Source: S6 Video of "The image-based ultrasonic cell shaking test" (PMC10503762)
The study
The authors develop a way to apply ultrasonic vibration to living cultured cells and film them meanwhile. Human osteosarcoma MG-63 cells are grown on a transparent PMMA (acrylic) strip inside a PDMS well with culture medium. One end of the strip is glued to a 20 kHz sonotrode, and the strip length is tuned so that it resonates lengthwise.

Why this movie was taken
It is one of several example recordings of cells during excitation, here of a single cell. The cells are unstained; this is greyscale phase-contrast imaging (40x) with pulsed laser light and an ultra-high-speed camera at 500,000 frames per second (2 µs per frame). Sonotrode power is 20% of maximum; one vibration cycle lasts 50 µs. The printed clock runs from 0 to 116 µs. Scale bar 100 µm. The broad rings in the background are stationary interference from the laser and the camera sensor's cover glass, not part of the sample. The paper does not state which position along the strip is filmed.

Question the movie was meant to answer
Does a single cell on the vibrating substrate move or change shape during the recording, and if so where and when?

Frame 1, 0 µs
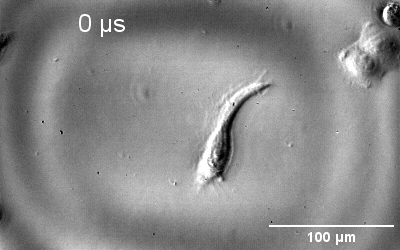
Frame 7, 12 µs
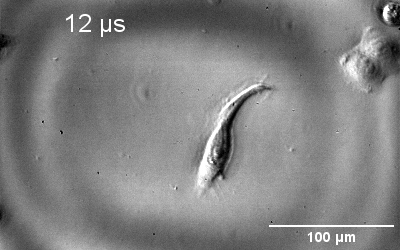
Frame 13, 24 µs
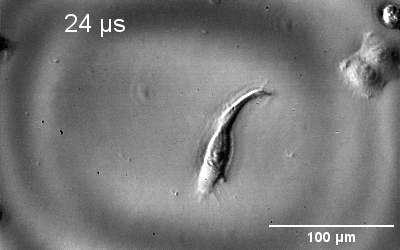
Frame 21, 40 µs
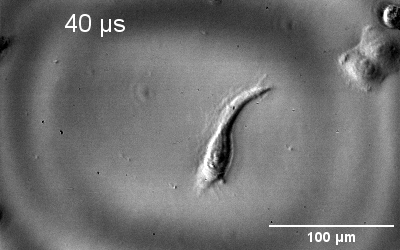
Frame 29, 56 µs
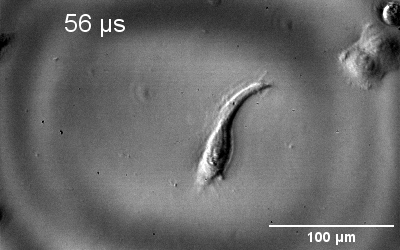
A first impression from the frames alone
The amplitude and lag together would fit a damped cell mode below the drive, near 8 kHz. Frames: amplitude ratio about 0.44 and lag near 90 degrees. Knowledge: a base-driven mass on a spring and dashpot with those two values has drive/natural frequency about 2.5 and damping ratio about 0.45. Its largest base-body offset should come about 3 µs before the strip turns, close to the 22 and 72 µs offsets seen; this is a consistency check, not independent proof. Inference: a natural frequency near 8 kHz, where base motion would be amplified rather than reduced. One lumped mode is a crude model and may hide distributed shear.

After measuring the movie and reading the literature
Lagging cell body does not reveal natural frequency
On a surface shaken at 20 kHz, the thick part of this one cell moves less than half as far as its base and almost a quarter cycle late, but a single driving frequency cannot show whether the cell has its own resonance near 8 kHz.

What cannot be decided comes first: S6 was filmed at one frequency, without ring-down, cell height or tracked fluid, so no test here can find a natural frequency.

What is seen: the cell does not ride the strip as one piece. Its basal fibres and a neighbouring cluster move with attached debris at about 5 px, or 4 µm. The nucleus moves 0.45 times as far and about 83 degrees late, and the largest base-body offset falls near 21.6 and 71.6 µs, about 3.5 µs before the strip turns. Sensor dust stays still and injected motions are recovered. The first reader's numbers hold, 90 degrees being the upper end.

The paper reports this behaviour in S1, attributes it to inertia and missing neighbours, and plots it in Fig 18. Of 15 cells or groups that I tracked in S6, S1, S4 and S7, six attached cells and one round cell are reduced and late; eight follow the strip more closely. The windows were hand-chosen.

The natural frequency is the new step. Its arithmetic is right: 0.44 and 90 degrees give 8.1 kHz, damping 0.46. But two numbers fix two parameters, and the offset timing is the same information. The near-constant relative phase, 205-213 degrees over 39 tiles, suits one mode, yet a free-top slab matches the nucleus with no peak and a power-law material gives 5% amplification. Tiles within this cell give 3.2-8.0 kHz. Across the six attached late cells, base-only fits give 5-12 kHz in three, 2 kHz in one and a negative spring in two; amplification of at least 1.2 is predicted in two of six, and in none once moderate drag to still fluid is added.

My reading is inertia plus lossy shear plus fluid drag, about 65%, for those six cells. Much counts against a pure version: slab loss angles above 90 degrees are impossible without extra drag, layered viscous models miss the nucleus, and two S7 regions exceed the scratch reference by 8-9%, which is either reference scatter or real elasticity. My S1 lag is also 49 degrees against about 61 read from Fig 18. Fluid drag is inferred: two particles and a round cell at 0.28-0.35 of the strip, 48-75 degrees late, make it plausible only.

A several-kHz mode with clear amplification remains possible, about 12%. Nearest related work derives moduli at 30-45 kHz, with storage above loss, or computes undamped modes at 7-49 Hz. My searches found no measured kHz mode of an adherent cell, which is not proof of absence.

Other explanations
1. One damped mode near 8 kHz with amplification (the finding). For: 0.44 and 90 deg give 8.1 kHz, damping 0.46; measured nucleus 7.3-7.6 kHz, damping 0.53-0.56; near-constant relative phase suits one mode; PMC9075802 reports constant storage and loss proportional to frequency at high frequency, the form a spring and dashpot need. Against: two unknowns from two numbers, so nothing is tested, and the offset timing is the same two numbers. S6 tiles give 3.2-8.0 kHz (5-95%), median 6.5, damping 0.76; the spur 2.0-3.7 kHz. Predicted amplification of 1.2 or more in 2 of 6 cells base-only (1.40 in S6, 1.22 in S4), 1 of 6 with drag 0.1, 0 of 6 with drag 0.3; drag 0-1 moves S6 from 7.4 to 14.8 kHz. A power-law material gives 5% at 3.8 kHz. Natural frequency 5-12 kHz with amplification above 1.2 in the S6 cell: about 0.12.
2. Distributed viscous shear, no mode, no extra drag: fits T but loss angles exceed 90 deg in most S6 tiles and both S7 cells. About 0.15 alone.
3. Oscillating fluid layer, amplitude = exp(-lag): close for one particle (0.29 against 0.33) and the round cell (0.28 against 0.27), worse for the second particle (0.35 against 0.43), wrong for the nucleus (0.45 against 0.24). Rejected as sole cause for the nucleus.
4. Artefact: static dust, attached debris, injection, reference-frame changes speak against. Strip bending, which the authors name, cannot be excluded as a contributor; attached fibres and cluster following the strip argue against it as main cause. About 0.05.

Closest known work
Nearest: PMC10503762 (source, opened): same setup, body lag and inertial reading in S1, Fig 18. Left as new: numbers for S6 and five more attached cells, and the demonstration that they do not fix a natural frequency.
PMC11040383 (passages opened): amplitude and phase of adherent cells at 30 and 45 kHz turned into storage and loss moduli; cells that move more lag more. Differs: driven by fluid, other cell lines, storage above loss.
PMC5198261 (passages opened): computed osteoblast natural frequencies 6.85-48.69 Hz, damping ignored; hundreds of times lower than 8 kHz, not measured.
PMC9075802 (passages opened): high-frequency cell rheology, bears on the form of the model.
PMC3948700 (passages opened): out-of-phase nuclear motion in vibrated cells, modelled at 30-100 Hz.
PMC10565720 (title and opening only): ultra-high-speed cell strain next to microbubbles.

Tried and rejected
Free-frequency fits: most well-tracked regions 19.9-20.3 kHz, tip 19.65; one small particle also 19.9-20.0. Harmonics as evidence of nonlinearity: mostly 1-3%. Exp(-lag) fluid layer for the nucleus: rejected. Viscous cell under water, 4-10 µm high, 1-10 times water viscosity: no listed case gives 0.46 at 83 deg. S2 reference debris tracked poorly, so no ratio. S3 debris amplitudes (1.28-1.52 px) are below the cells (1.89), so only phase is used there. S7 ratios above 1 against the scratch were not re-checked with other substrate windows; raising the reference to the spread cell's amplitude would lower the S7 late-cell ratios and make the fitted spring more negative (hand arithmetic).

